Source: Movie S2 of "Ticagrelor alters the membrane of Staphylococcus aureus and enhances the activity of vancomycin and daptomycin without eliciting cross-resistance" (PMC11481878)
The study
The authors treat Bacillus subtilis and Staphylococcus aureus with ticagrelor, a heart-patient drug that also has antibacterial activity, and use reporter strains, dyes, microscopy and lipid analysis to investigate how it acts on the cells.

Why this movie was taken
It is one of three time courses using the same dyes. This one has B. subtilis with 20 µg/mL ticagrelor, the minimal inhibitory concentration; the companions have vehicle (1% DMSO, Movie S1) or the pore-former nisin (10 µg/mL, Movie S3). Green is SYTOX Green, a dye that cannot cross an intact membrane. Red is FM 4-64, which stains the membrane to illustrate cell shape. The grey background is a transmitted-light image, probably phase contrast. Single panel; scale bar 5 µm. The printed clock runs from 0.0 to 1.0 hours, although the legend says 0 to 0.6 hours; there are about 10 distinct frames. The exact strain is not stated in the legend (probably 168 trpC2).

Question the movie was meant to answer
Does SYTOX Green signal inside the cells change during ticagrelor exposure, and if so, when and in which cells?

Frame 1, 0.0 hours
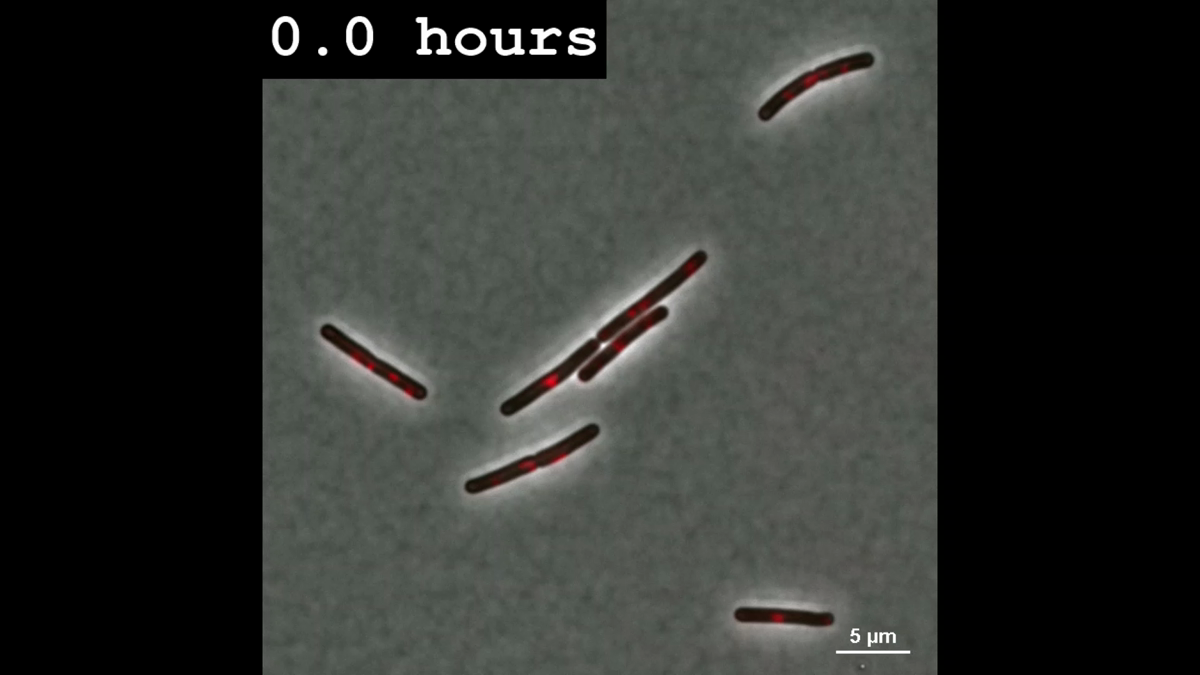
*Bacillus subtilis* cells are rods enclosed by one lipid membrane inside a thick peptidoglycan wall. That membrane holds the proton gradient and ion balance, anchors the wall-building and division machinery, and keeps large cations such as SYTOX Green away from the chromosome. SYTOX fluoresces strongly once bound to nucleic acid, so signal inside a rod would report a membrane breached enough to admit the dye. It would not report milder damage: ions can leak, or the membrane potential collapse, without SYTOX entering. The experiment asks whether ticagrelor at its MIC opens the barrier this far.

At the first time point the barrier is holding in every rod: none shows SYTOX signal, and all remain phase-dark, as expected of cells that have kept their dense cytoplasm. Several are long, and some are notched near the middle or joined end to end, so they were probably growing and dividing when mounted.

The membrane may already be disturbed, though. FM 4-64 is concentrated in discrete patches, some at possible division sites but others along the sides, whereas rods in the companion vehicle movie show a fairly even outline with sharp bands at the septa. Ticagrelor has probably begun reorganising lipids or causing membrane infoldings before imaging started. Such patches are not specific to it, because rods first seen under nisin carry small ones too.

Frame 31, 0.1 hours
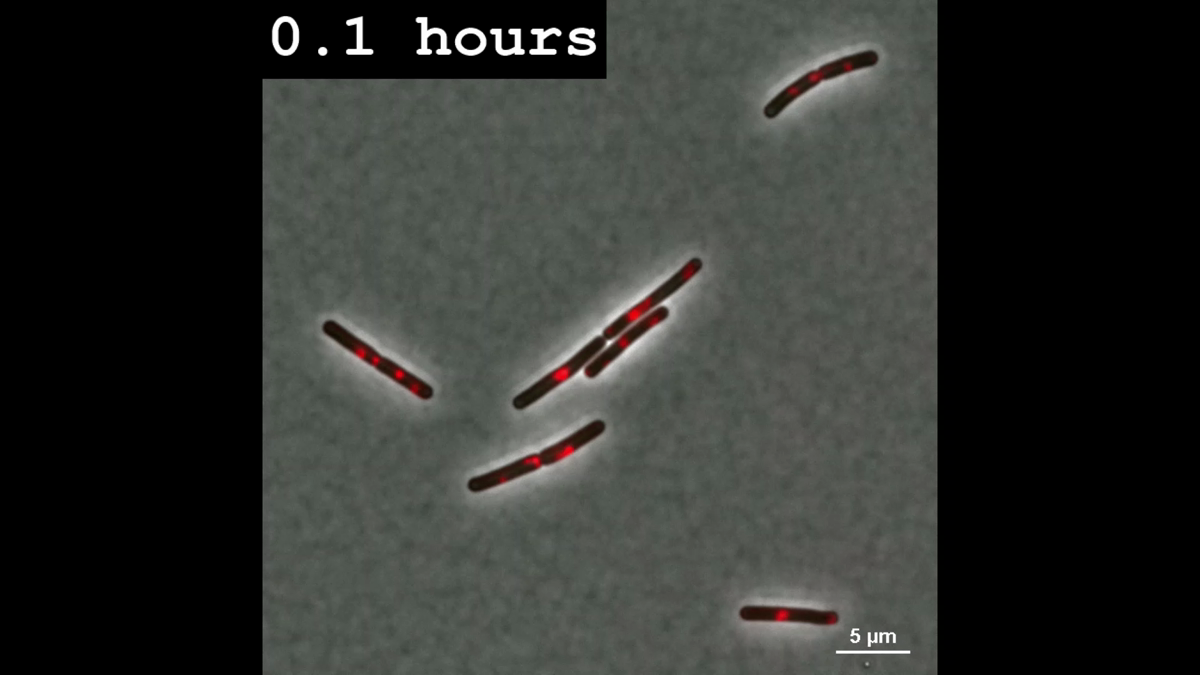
The barrier to SYTOX is still closed about six minutes in: no rod shows signal and all stay phase-dark, so whatever ticagrelor is doing has not opened holes large enough for the dye to reach the DNA.

The membrane inside that barrier becomes more uneven. FM 4-64 foci roughly double in brightness in the left and lower pairs, and in the upper rod of the central chain two or three small foci now appear as one large one. Membrane is probably collecting there as infoldings or fluid lipid domains; in other work, collapsing the membrane potential clusters fluid domains in this way (PMC11237406), but nothing here reports the potential. Continued dye uptake could contribute, although FM 4-64 does not brighten in the vehicle movie.

Growth has failed in some rods. The chain shortens by about 9% and the short rod beside it by about 7%, and the chain's two main foci draw together by a tenth, so this is more than a change at its ends. Lost turgor, from ions or small solutes escaping before SYTOX can enter, is a good explanation, though tilt is possible. The left and lower pairs still lengthen by 2–4%, against nearly a fifth in untreated cells over the same time. Sharper notches in two rods suggest daughters are separating, probably at septa already built.

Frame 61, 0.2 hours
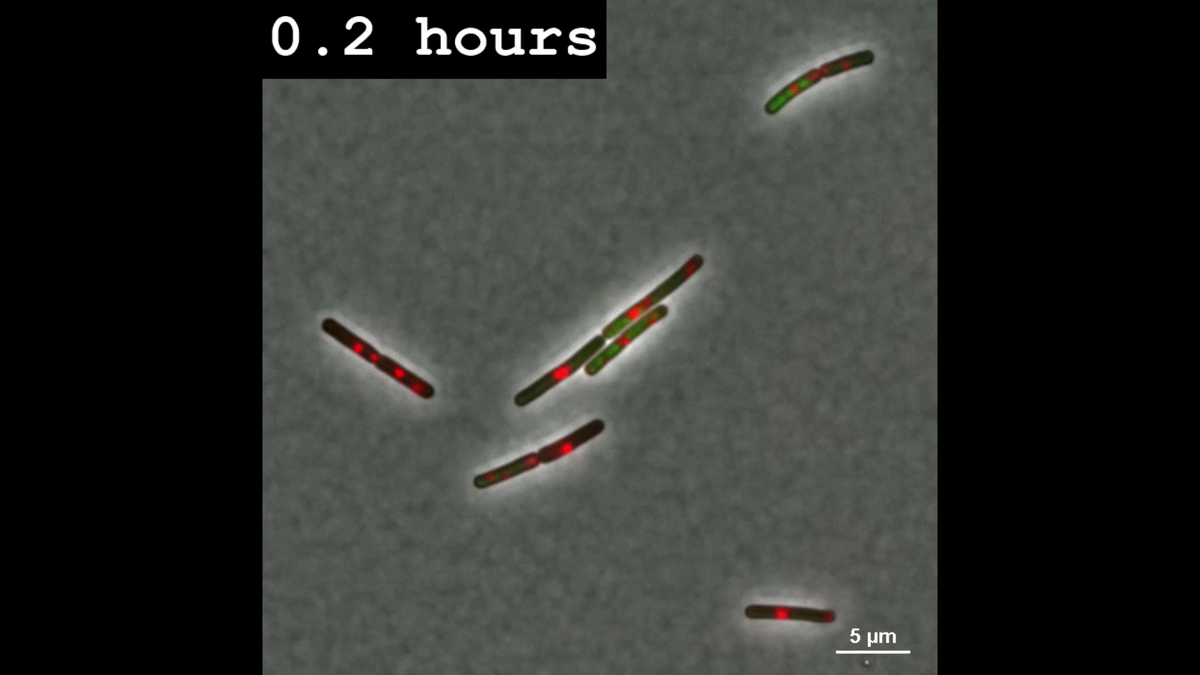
The membrane barrier has now failed in most rods: between about 6 and 12 minutes, SYTOX reaches the DNA most strongly in the inner half of the upper chain rod, the short rod beside it and one half of the curved pair. Weaker signal appears in the upper chain rod's outer half, the lower chain rod, the curved pair's other half and one half of the lower pair, and a trace in the isolated rod. Where it is strong, the signal lies in blocks between FM 4-64 patches, as expected of dye bound to nucleoids.

Each compartment seems to fail on its own. In the lower pair one sister admits dye while the other stays dark, so a completed septum probably separates their cytoplasms. Both sisters of the left pair still exclude it. Weak signal could mean a smaller breach or a later one.

Leakage comes with lost volume. The leaking lower sister shortens by about a tenth, narrows and turns paler, the isolated rod shortens by about 9% and the curved pair by 5%, while the dark left pair still lengthens. Escaping solutes probably drop the turgor and let the stretched wall relax.

Patch size does not predict entry, since intact rods also carry bright foci. Patches preceded detectable dye, so disturbed lipid packing may precede leakage, but that order does not prove cause. The patch beside the leaking lower sister's septum has dimmed.

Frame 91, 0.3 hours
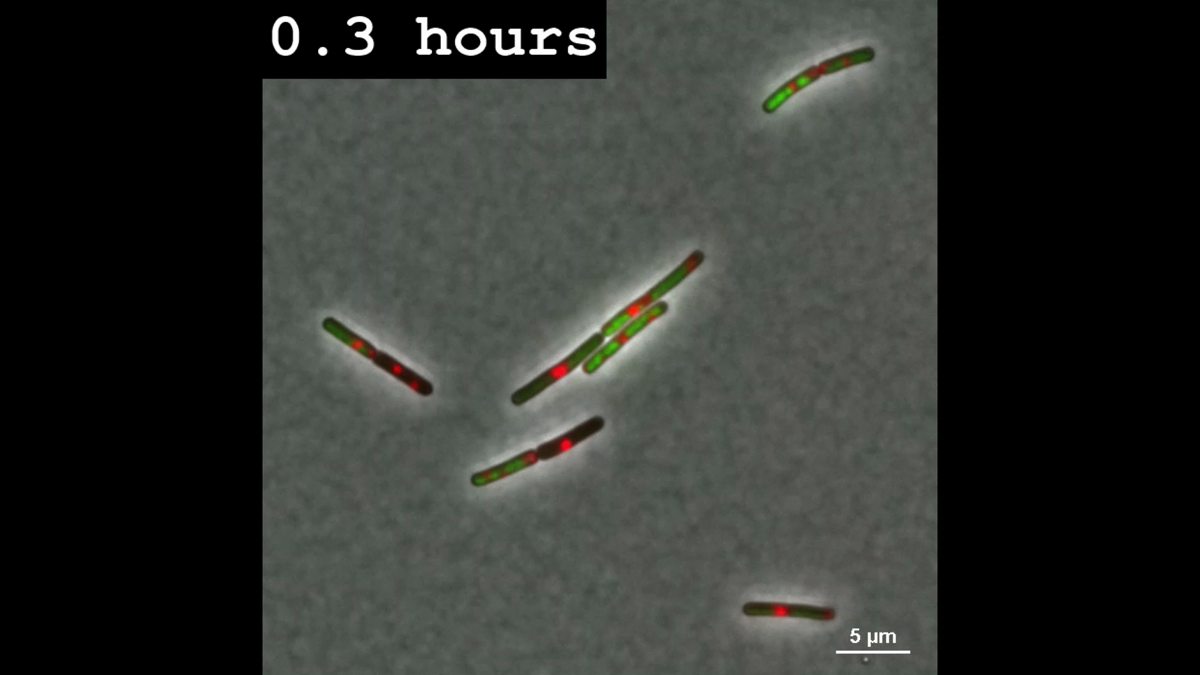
The breach is spreading compartment by compartment, and dye keeps accumulating where entry has already begun. SYTOX brightens in the short rod beside the chain, the chain rods, the leaking lower sister and both halves of the curved pair. In the left pair one sister has newly admitted dye while its partner stays dark, as does the intact lower sister, supporting separate membranes at the septa. The isolated rod shows only faint signal.

The newly leaking left sister changes shape as dye enters: it shortens by about 7%, narrows and turns paler, while its dark partner across the septum still lengthens slightly and keeps its width. Tilt or focus would affect both sisters, so lost turgor within one compartment is the better explanation.

This gradual rise in SYTOX suggests continuing slow entry and DNA binding rather than sudden rupture. The rods keep their rod form and remain largely phase-dark, so the wall holds and there is no obvious lysis.

Within the upper chain rod, SYTOX stays brighter on one side of the large FM 4-64 patch than on the other. A septum there may separate two compartments, though unequal DNA could also explain it. The septal focus dims in the newly leaking left sister, perhaps from membrane rearrangement, but its intact partner's foci also fade, so bleaching or focus may contribute.

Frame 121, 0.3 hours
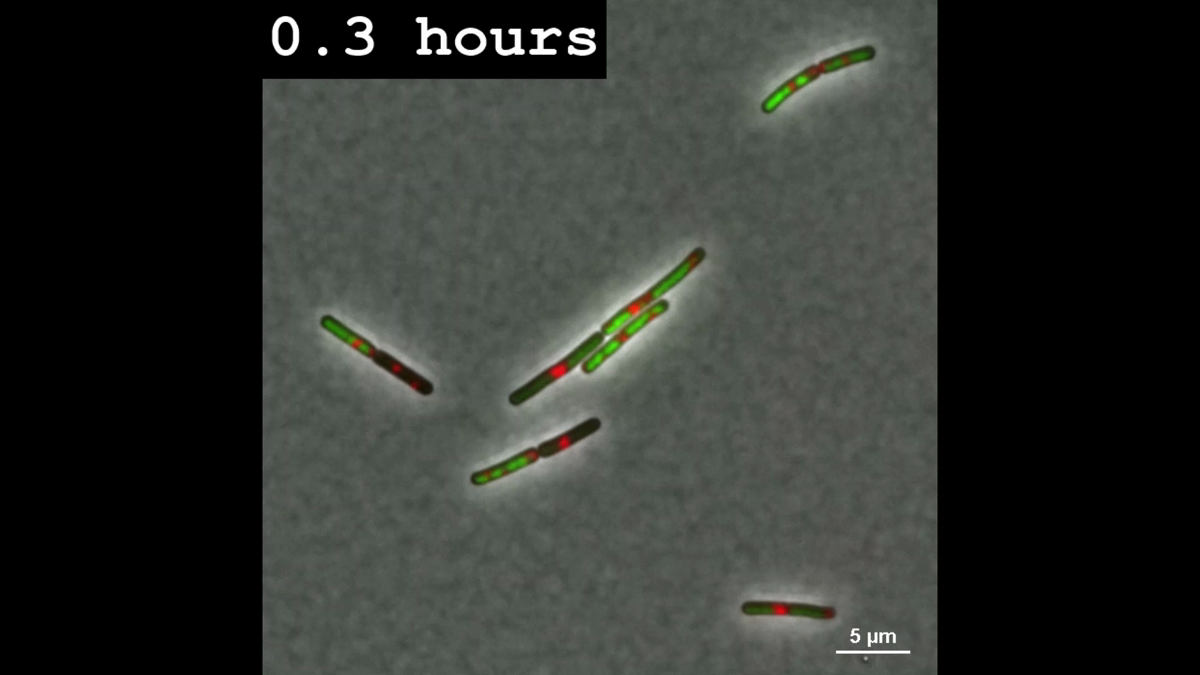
The barrier is now failing in one of the last two intact compartments. The formerly dark lower sister shows faint SYTOX along its length and has shortened by roughly a tenth and narrowed, while its FM 4-64 focus has dimmed slightly. Its partner and the left pair's leaking sister changed the same way when they began to leak, so lost turgor is a good explanation: as solutes escape, the stretched wall relaxes without breaking. Only the dark sister of the left pair still excludes dye.

The loss of length is not permanent. The curved pair, isolated rod, chain and short rod, all breached by 0.2 hours, are now about 4–5% longer than they were then, though still thin. Partial recovery of turgor or slow stretching of the wall could do this.

Compartments already breached keep filling. SYTOX rises most in the left pair's leaking sister, the leaking lower sister and both halves of the upper chain rod. The lower chain rod and the isolated rod stay weak, although both carry large FM 4-64 foci, so focus size still does not predict how fast dye enters. The lower chain rod's signal differs across its focus, which could mark another septum. Foci also fade in the intact left sister, so dimming alone is not evidence of leakage.

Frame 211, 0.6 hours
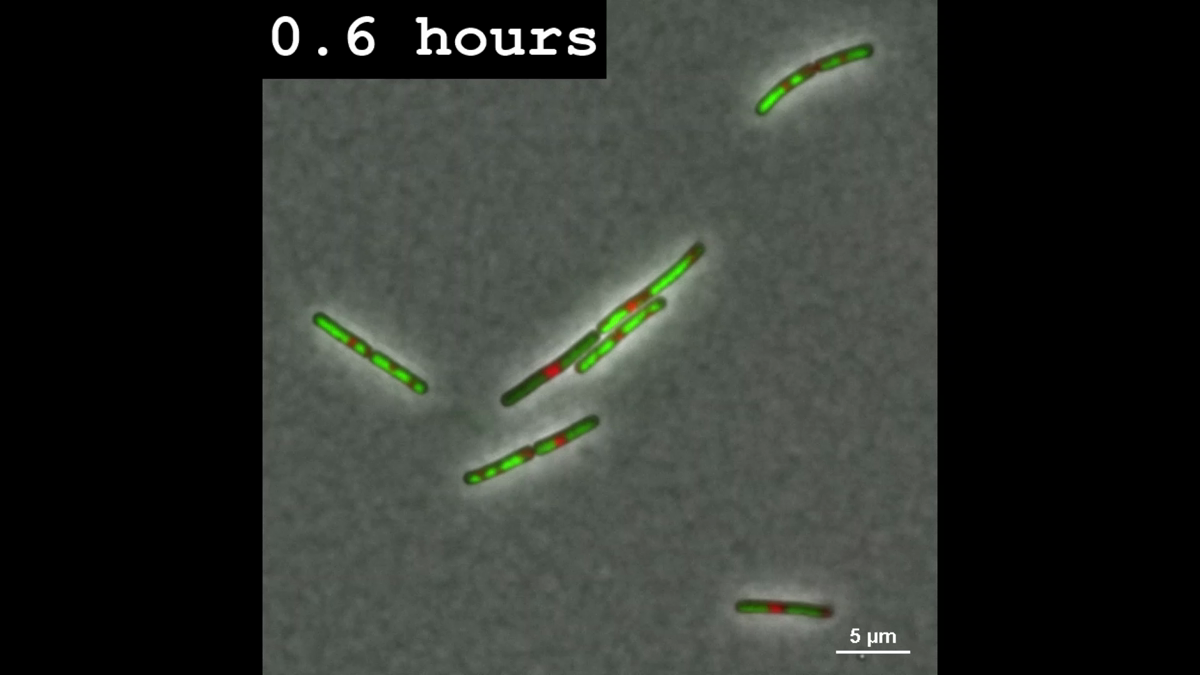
The barrier has now failed in every compartment. The last holdout, the dark sister of the left pair, still excludes SYTOX at 0.4 hours, shows weak signal at 0.5 and strong nucleoid-like blocks by 0.6, overtaking rods that began leaking much earlier. It goes from closed to filled in about ten minutes, so late onset does not mean slow entry, and its breach was probably larger than most. As it begins to leak it shortens by about 5% and narrows, repeating the change seen in the other compartments.

The lower sister's faint signal strengthens steadily over the same time, confirming real entry, and the outer half of the upper chain rod becomes bright. The lower chain rod and isolated rod keep filling, but slowly.

FM 4-64 foci in the last sister lose about a third of their brightness by 0.4 hours, while its barrier is still closed, and change little as dye then floods in. So entry is not what removes them. The lower chain rod's large focus loses only about a tenth in that time, so bleaching alone is an unlikely cause; membrane redistribution or a shift in focus may add to it.

The lower sister regains some length but stays narrower than before it leaked, which fits lost turgor. Walls remain intact, without visible lysis.

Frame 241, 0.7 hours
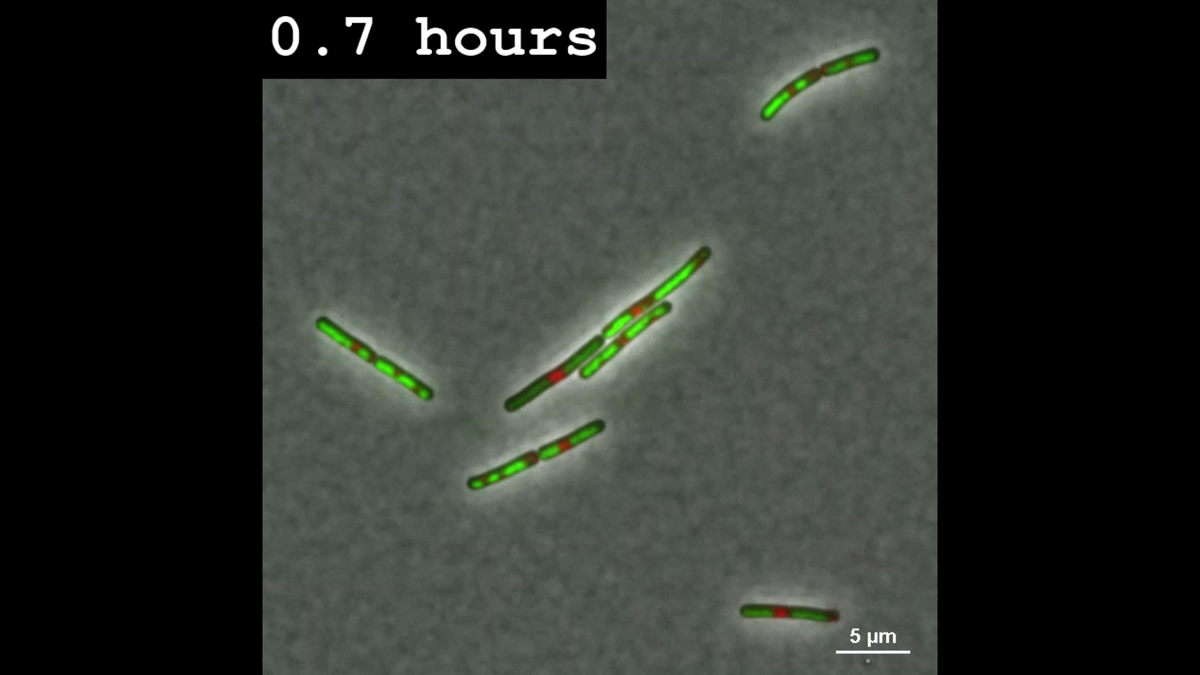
Most of the population is near a plateau: every compartment is already breached, and the brightly filled rods change little over these roughly six minutes. Their DNA may be close to equilibrium with the dye, although display saturation could hide a further rise. Entry continues most clearly in the late-leaking lower sister, whose SYTOX signal strengthens by about a fifth on both sides of its FM 4-64 focus.

The lower chain rod and isolated rod remain weak long after they first admitted dye, but they too gain about a tenth. A slow, continuing rise fits breaches that are small and still open better than brief ones that resealed. The lower chain rod's halves still differ across its large focus, which fits a septum there but does not prove one.

FM 4-64 foci dim slightly in fast- and slow-filling rods alike, favouring bleaching. The upper chain rod keeps its focus despite strong SYTOX on both sides, so a filled compartment can retain such an accumulation. No rod lyses, so the walls still hold. All measure 1–3% longer, far below the nearly one-fifth gain of vehicle-treated cells in the same time, so normal growth has not resumed.

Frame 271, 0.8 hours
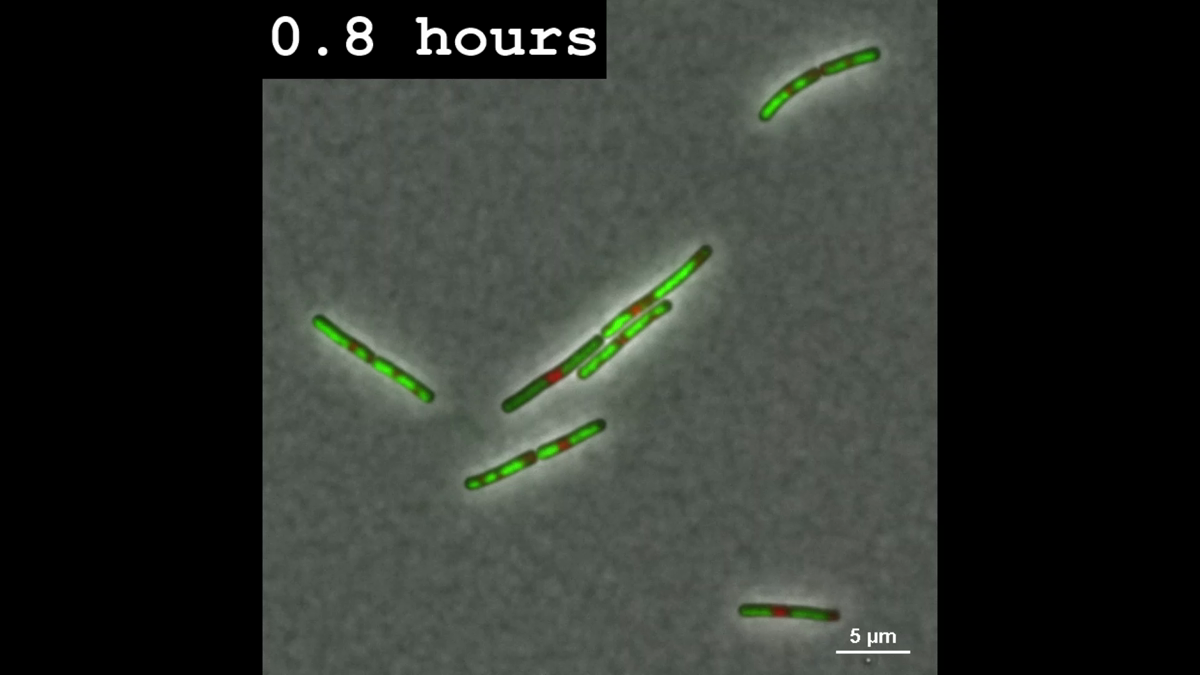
The late-leaking lower sister is still taking up dye: its SYTOX signal rises on both sides of the FM 4-64 focus and reaches about the level of its partner, so a slow breach can eventually fill a compartment. The lower chain rod and isolated rod also gain by roughly a tenth yet remain weak, and the other rods stay near their plateau.

SYTOX held on DNA records that the barrier failed, not that it is still open, so bright rods could have partly resealed; the rods still gaining signal must remain at least slightly permeable. Length does not settle it. The left pair is about 4% longer, with both sisters contributing, and every other rod is 2–3% longer. Residual growth would require some retained turgor and energy. But rods in the nisin movie also lengthen by a few percent per step at first and more slowly later, long after all have filled with SYTOX, so elongation need not mean recovery. Slow stretching of a wall still being cut by autolysins is one passive alternative, and settling or focus could add to it.

FM 4-64 foci dim again, including in the lower sister, but bleaching remains sufficient. No rod lyses.

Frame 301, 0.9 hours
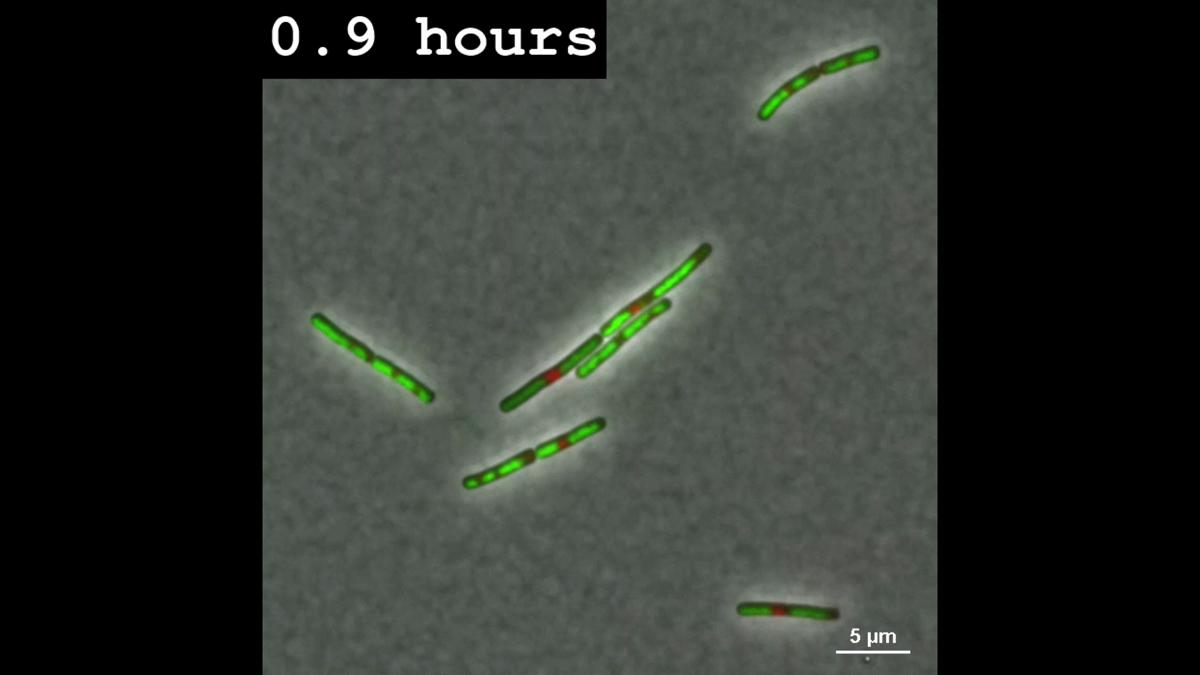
Little changes over these roughly six minutes, so the system is near its end state: every compartment is breached, and the bright rods roughly hold their SYTOX signal. The late-leaking lower sister now matches or slightly exceeds its partner. The lower chain rod and isolated rod remain weak but still gain a little, which favours small breaches that stay open, although less accessible DNA could also limit their signal.

FM 4-64 foci fade sharply in the left pair's earlier-leaking sister and the short rod beside the chain, where SYTOX now looks more continuous across their former positions. The lower chain rod's large focus hardly dims over the same interval, so bleaching alone does not explain the difference. Membrane may be dispersing in those two rods, and nucleoids may be spreading into the space, but bright SYTOX or a change in focus could look similar.

Rod lengths rise by only 1–2% at most. That is near measurement error in any one rod, but no rod shortens clearly, so the slow lengthening probably continues at a lower rate. The same slowing occurs in nisin-filled rods, so it gives no evidence of living growth. The rods keep their shape and stay phase-dark, without lysis.

